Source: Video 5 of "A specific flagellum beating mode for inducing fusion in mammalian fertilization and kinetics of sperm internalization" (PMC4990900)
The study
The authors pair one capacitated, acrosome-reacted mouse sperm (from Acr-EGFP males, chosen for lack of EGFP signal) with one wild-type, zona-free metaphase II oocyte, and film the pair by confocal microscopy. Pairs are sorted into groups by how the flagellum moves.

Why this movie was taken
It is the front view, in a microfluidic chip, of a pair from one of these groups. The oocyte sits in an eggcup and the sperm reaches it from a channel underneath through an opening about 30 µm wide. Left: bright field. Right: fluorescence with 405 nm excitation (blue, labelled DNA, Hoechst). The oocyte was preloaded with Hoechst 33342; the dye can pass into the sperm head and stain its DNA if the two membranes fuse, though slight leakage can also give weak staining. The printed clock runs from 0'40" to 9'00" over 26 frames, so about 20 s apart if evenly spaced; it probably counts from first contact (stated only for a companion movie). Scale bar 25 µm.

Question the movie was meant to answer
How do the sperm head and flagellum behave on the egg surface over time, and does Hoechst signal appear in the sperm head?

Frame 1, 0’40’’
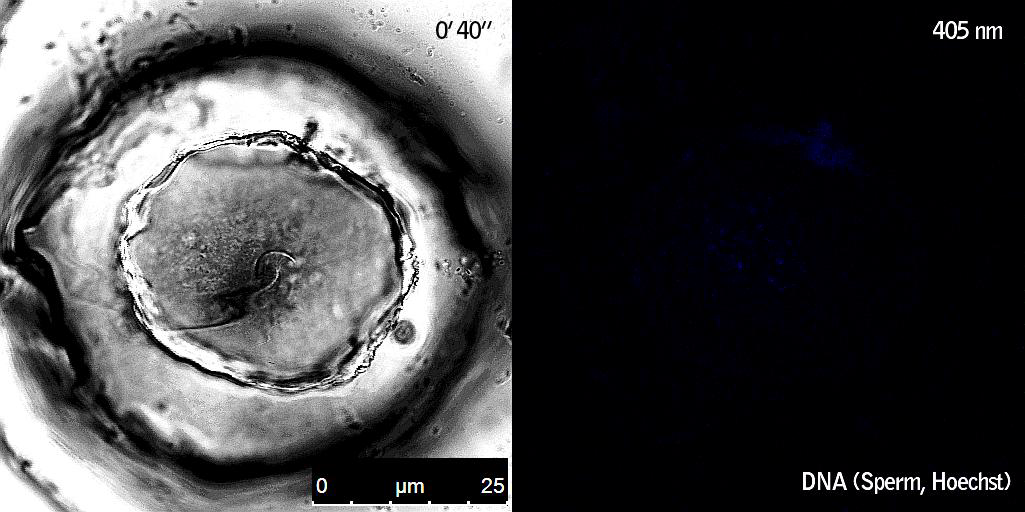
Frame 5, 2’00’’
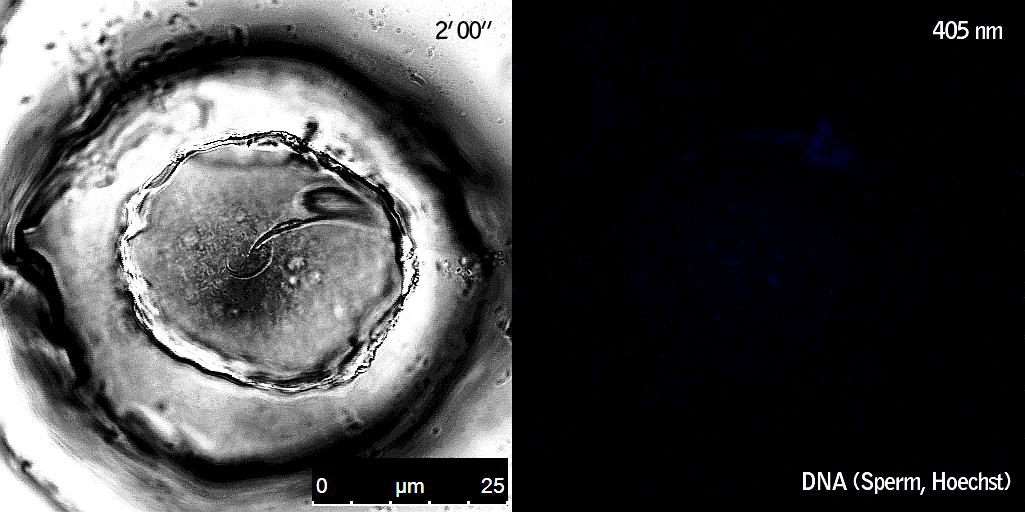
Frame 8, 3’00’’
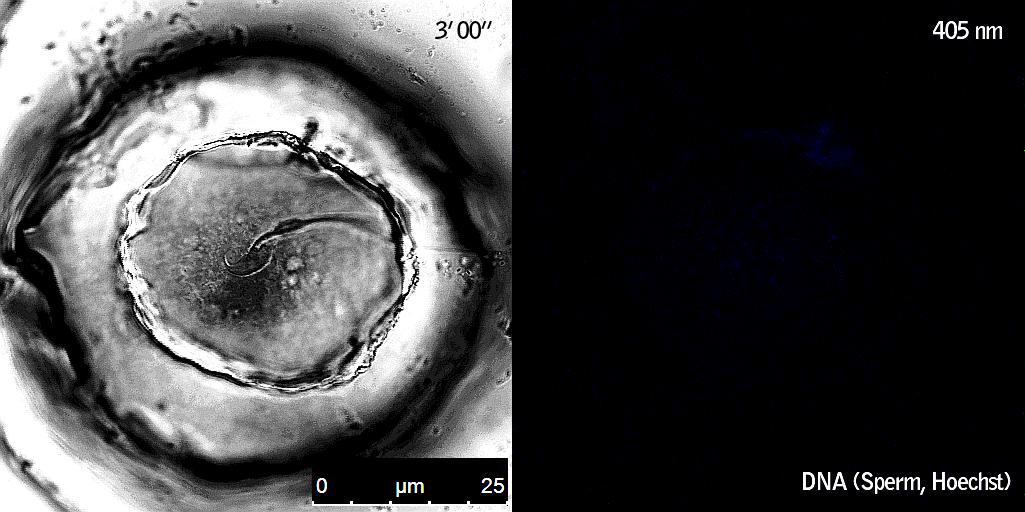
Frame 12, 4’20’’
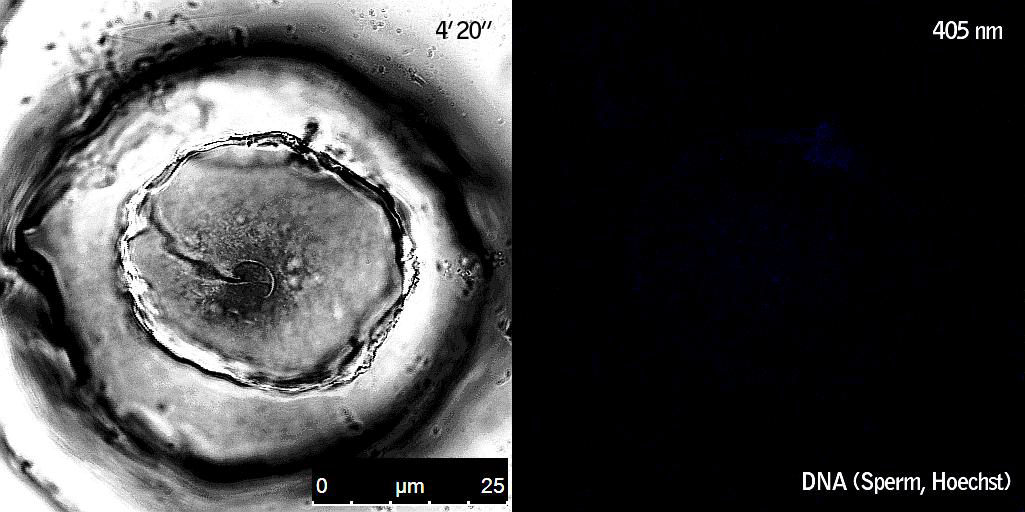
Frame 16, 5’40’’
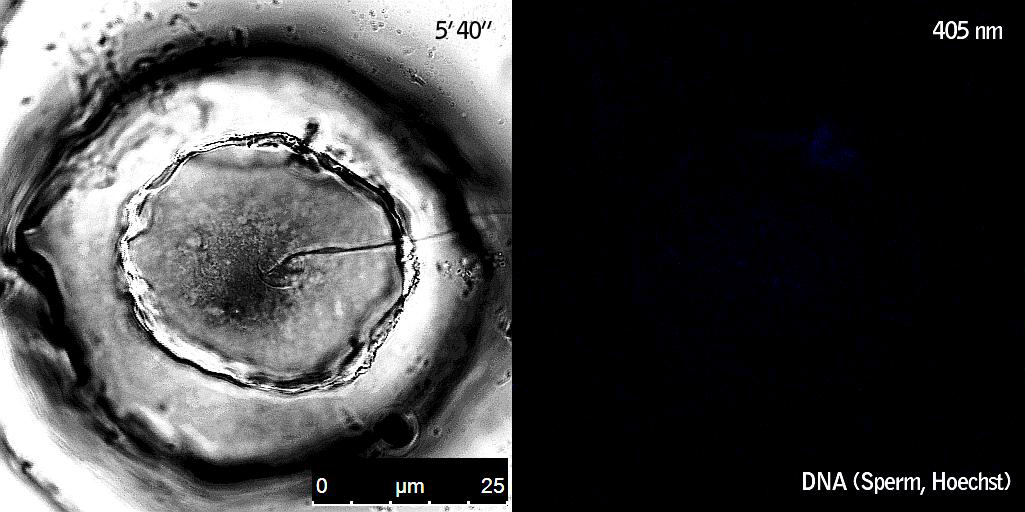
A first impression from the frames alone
One sector of the opening is never occupied by the flagellum, so the swings look bounded, not rotary. Seen: the flagellum is found on the clock side where it starts, across the top of the opening, and round to the lower right, but never in the lower sector (roughly a third of the circle) in any of the 23 independent frames. The first sweep passes visibly through the top (1'20"). Inference: steady rotation sampled every 20 s should sometimes have landed in the empty sector, so bounded back-and-forth swinging through the top is favoured. This is stronger evidence than the shortest-path argument in the notes. Possible causes are elastic wind-up of the contact, trapping of the distal tail at the rim, channel geometry or residual flow.

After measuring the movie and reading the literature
Sperm tail's empty sector barely supports swinging
In one film of a mouse sperm that failed to fertilize, the near part of the tail points away from the bottom of the window in all 23 distinct images, but the images resemble their neighbours so much that this only weakly favours swinging over free turning.

Two tests this claim needs cannot be run: tail angle at video rate, and a second front view with the chip turned. Everything below concerns one sperm-egg pair and 23 distinct frames (three of the 26 are exact repeats).

The study describes non-fertilizing sperm whose strong tail strokes turn the head about a small anterior attachment on the egg. The first reader saw that the tail never points to the bottom of the opening and inferred bounded swinging.

For the near part of the tail the gap is there, in 23 of 23 frames. Its width depends on the method: 102 degrees by mean direction, 83 by any traced pixel, 76 by automatic peak. The blurred first frame sets one edge; without it the gap is 142 or 118 degrees. It is not a blind spot, since tails artificially placed there were found in 99.8% of trials. In 1 of 23 frames, at 1'20", the tail follows the rim clockwise and a thin line lies just outside the lower rim, twice as strong as in any other frame. It is probably the far tail; the join is not visible.

The inference is too strong. Neighbouring frames resemble each other (autocorrelation 0.62), equivalent to roughly seven independent looks. Seven random looks leave such a gap 81% of the time, and a freely wandering tail 37% of the time. The gap therefore favours a bound by at most 2.7 times. Against this reading, the factor rises to 5.8 without frame 1, and correlation is weaker in the second part of the movie (0.29). So it is weak evidence, not none.

Bounded swinging is likely for a different reason: the paper measures it, 175 +/- 10 degrees at 0.9 beat/s, drawn as a two-way arc. Twenty of 23 directions here fit in 181 degrees, although all 23 span 258. Irregular one-way turning is not excluded by these frames. Causes such as elastic wind-up, rim trapping or flow are untested; no other movie can test them.

One oddity remains. A 0.9 beat/s swing sampled every 20 s should look unrelated from frame to frame unless its rate is steady to about 1% or better. Here sides last 20 to 200 s. Slow wandering is possible, but so is stroboscopic sampling.

Nearest work is the source paper itself. Head-tethered mouse sperm spin and reverse on glass chambers (PMC4354980), tethered human sperm revolve (PMC5680276), and tangential head rotations occur in failing sperm within the zona (PMC12894720). Little is left as new.

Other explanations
1. Bounded swing (the paper's whiplash mode). Likelihood 75% as a description of the motion.
For: Fig 2a draws a two-way half-circle and Fig 2b gives 175 +/- 10 degrees; 20 of 23 directions fit in 181 degrees.
Against: all 23 span 258 degrees, 22 span 218, and the gap alone adds only a factor of 2-6.

2. Irregular one-way turning, aliased. Likelihood 10%.
For: not excluded. The same angles read as all-clockwise need 11.6 turns in the 23 frames; the 11 clockwise and 11 counter-clockwise count assumes the shortest path.
Against: the paper describes oscillation. Constant-speed turning fits poorly (best -6.5 degrees per frame, R = 0.62 against 0.47), although its permutation p of 0.0055, which ignores autocorrelation, is nominally in favour.

3. A fixed bound from elastic wind-up, rim trapping, channel shape or flow. Likelihood 15%, overlapping with 1.
For: the tail follows the rim in frame 3.
Against: no control; untested.

4. Stroboscopic persistence (0.9 beat/s times 20 s = 18 cycles). Likelihood 15%, compatible with 1.
For: in simulation it gives the observed correlation if frequency is steady to about 0.5% (p = 0.40-0.59), and for a 175 degree swing 1% is not excluded (p = 0.074).
Against: at 2%, p = 0.0003 or less.

5. Blind spot or focus. Likelihood 2%.
For: uneven shading.
Against: injection test.

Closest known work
Nearest: PMC4990900 (source, opened). Same movie and mode, bounded 175 degree swing reported. Left as new: only the tail directions of one pair over 7 min 20 s and their serial correlation.
- PMC12894720 (opened): erratic beating with abrupt head rotations tangential to the oolemma in non-fusing sperm inside the zona. No angle series in the passages read.
- PMC4354980 (opened): mouse sperm tethered at the base of the head spin, and reverse when the head rolls to the other cheek. Chamber surface, seconds, different attachment.
- PMC5680276 (opened): tethered human sperm revolve about the head at 0-0.5 Hz. Different species and substrate.
- The 2018 CD9 paper cited in PMC12894720 was not returned by two searches and was not opened.

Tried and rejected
- Treating 23 frames as independent: rejected.
- My first wording that the gap carries no usable evidence: withdrawn; it favours a bound by 2.2-5.8 times.
- My first claim that the tail changes side every one to three minutes: withdrawn; runs are 20-200 s, 6 seen against 9.9 expected, p = 0.034.
- My claim that a 258 degree span conflicts with the paper: weakened, since 20 of 23 frames fit in 181 degrees (its 23-of-23 value of 0.0 is a wrap-around error, the correct value is 258).
- My use of equal clockwise and counter-clockwise steps against one-way turning: withdrawn, as it assumes shortest paths.
- Constant rotation: poor fit. Blind spot: rejected. Drift: small. Video 1 repeat: side view, no clock.

